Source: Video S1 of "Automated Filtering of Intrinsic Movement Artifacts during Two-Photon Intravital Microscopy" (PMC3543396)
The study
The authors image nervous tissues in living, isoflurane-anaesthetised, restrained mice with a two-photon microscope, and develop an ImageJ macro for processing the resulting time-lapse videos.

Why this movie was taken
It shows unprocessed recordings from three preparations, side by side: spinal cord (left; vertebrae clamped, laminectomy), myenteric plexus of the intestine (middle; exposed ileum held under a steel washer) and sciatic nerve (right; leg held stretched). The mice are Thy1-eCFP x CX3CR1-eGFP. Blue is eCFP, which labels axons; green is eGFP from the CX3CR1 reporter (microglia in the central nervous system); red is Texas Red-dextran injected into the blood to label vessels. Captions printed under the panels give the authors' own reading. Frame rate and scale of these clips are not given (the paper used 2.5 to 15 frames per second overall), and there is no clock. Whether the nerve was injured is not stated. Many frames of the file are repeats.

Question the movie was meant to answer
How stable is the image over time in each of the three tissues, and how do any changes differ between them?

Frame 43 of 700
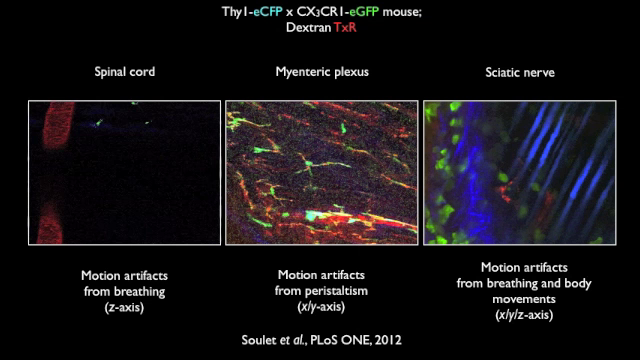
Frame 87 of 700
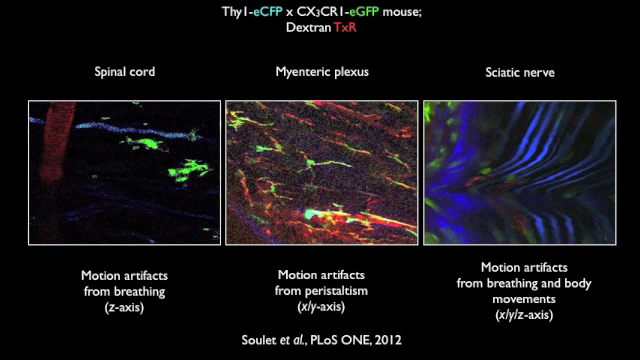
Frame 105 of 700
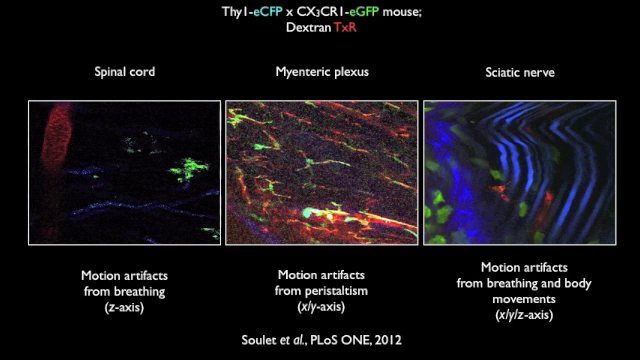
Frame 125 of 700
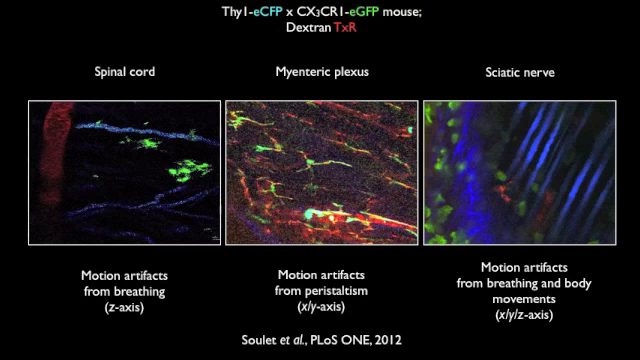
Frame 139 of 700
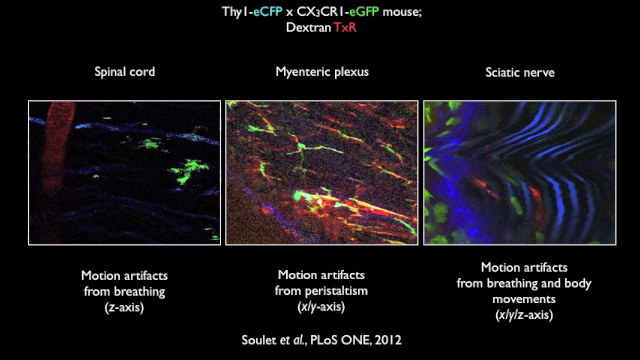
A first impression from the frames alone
Successive small eGFP cells step along one route and stop at, or merge with, the same bright cell. Seen: small compact eGFP profiles approach the brightest cell along the same path in several episodes (about 27-53, 185-191, 249-259, 327-339, 401-413, 437-447), while branched neighbours keep their spacing. Established: CX3CR1-eGFP labels blood monocytes as well as tissue macrophages. Inference: these are monocytes rolling in one small vessel that slow or pass out of section at a fixed point. A focus shift would not carry one profile along a path among fixed neighbours. The background does not mention cell traffic, and a movement-artefact movie may contain leukocyte dynamics. At roughly one cell diameter per image and the paper's frame rates, patrolling crawl seems too slow.

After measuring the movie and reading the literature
Green immune cells converge on one gut-wall point
In one recording of a mouse gut wall, small green cells, probably blood-borne immune cells, come one after another from two opposite sides and disappear beside the same bright fixed cell, most likely where two small veins join and leave the imaged plane, although the exit itself could not be seen.

Two things remain untested. No cell was detected leaving the point where these cells vanish, and the clip has no clock. The vessel junction and the rolling are therefore inferences.

What is seen is firm, in one recording. The gut panel was filmed to show peristaltic movement. Held still on the bright eGFP cell, nearby cells barely move, while 11 small round eGFP profiles enter from the left along one curved route. In 9 of 9 that could be followed, all 24 steps point toward the bright cell. The first reader's observation is real, with more episodes than listed.

The reader missed half of it. Beside the dextran-rich vessel on the other side, 7 of 7 similar tracks run the opposite way to the same place. A test that needs no hand linking gives opposite directions on the two routes, each p<1/2000, and nothing on four parallel control lines. Farther right along the vessel, no direction was detectable. One profile stays put for about 25 images, then lets go and follows the rest. The authors' own aligned version shows the same tracks, but it is the same recording.

The bright cell does not grow: 118.8 px at the start, 117.9 at the end, after 16 tracked arrivals. 'Merging' is best read as overlap. Left-hand steps shorten from 10.0 to 4.7 px and all 9 profiles dim before vanishing, though the bright cell's own light adds to the dimming. Two streams running into one point without an exit in the plane suggest a junction of two small vessels, probably venules, draining up or down (0.65). The left route holds more dextran than tissue above it, but only slightly more than tissue below. Capture at the bright cell is not excluded (0.1).

Monocyte identity is plausible from the reporter, not shown. With an approximate 1.9 um per pixel, crawling at published patrolling rates would need about 18-70 s per image and would not be so strictly one-way. The paper's brain clip is slower than the Methods range, so speed cannot settle rolling against slow flow.

The source does not report this. Leukocyte rolling and adhesion in mouse ileal venules, even in sham animals, is published (PMC522820). What is left is a clear instance with a CX3CR1 reporter at a probable junction: modest interest. A z-stack, frame times and a vessel-wall label would settle it.

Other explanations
1. Patrolling crawl, about 0.07. PMC5742122 gives about 9-36 um/min, with or against flow. At about 10.6 um per left step even 36 um/min needs about 18 s per image. No reversal in 47 steps. Not excluded: the gut clip has no clock, and the S2 brain clip runs at seconds per few file frames, so the Methods range of 2.5-15 images/s cannot be assumed.

2. Motion or focus artefact, below 0.03. Two neighbouring streams move oppositely past neighbours with median steps of at most 1 px.

3. Capture, uptake or transmigration at the bright cell, about 0.1 (raised: no exit was detected, and tracks slow and dim there). Against: no area gain after 16 tracked arrivals; cells vanish within 1-3 images.

4. Slow free flow without wall contact, about 0.35 for most cells, especially 13-15 px steps. Six single-image spots elsewhere, away from gross tissue jumps, may be faster transits. 1 arrested cell shows contact for that cell only.

5. Lymphatic transport, about 0.05: route contains intravenous dextran, and two-sided inflow to one point fits a vein better; not tested.

6. Other eGFP+ blood cells (NK or T subsets): not separable from monocytes here.

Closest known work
Nearest: PMC522820, opened. Mouse ileum intravital microscopy; sham venules already show occasional leukocyte rolling (2.4 +/- 1.2 cells/min) and adhesion. Same organ and process; differs in label (rhodamine-6G, not CX3CR1), and the passages read describe no junction. What is left as new is only this instance: CX3CR1-eGFP cells arriving from two sides at one point in the muscle-layer field, in 1 recording.
PMC5742122, opened: review of CX3CR1+ patrolling including mesenteric venules; says monocyte rolling is not clearly defined. Same likely cell class; much slower, less straight motion.
PMC5332504, opened: two-photon CX3CR1-GFP monocytes crawling in spinal cord vessels. Same reporter; different tissue and behaviour.
PMC6008471 and PMC10272736, not opened, snippets only: adhesion near the capillary-venule transition; vessel layout of mouse colon wall.

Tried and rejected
Registration artefact: rejected, the authors' affine panel gives the same tracks. Hand-linking bias: rejected, direction holds without linking. Focus change: no consistent sharpness shift. Growing cluster: none. Outlet search by event-triggered averages: negative twice. Direction along the far right vessel: not significant. Scale: maximum centre-cell step about 30.5 um against 15.65 px gives about 1.9 um/px, cross-to-circle distance about 1.7-2.2 by hand estimate; approximate. Absolute speed: abandoned, no clock. Single-image spots at tissue jumps (129, 133, 267) discounted.

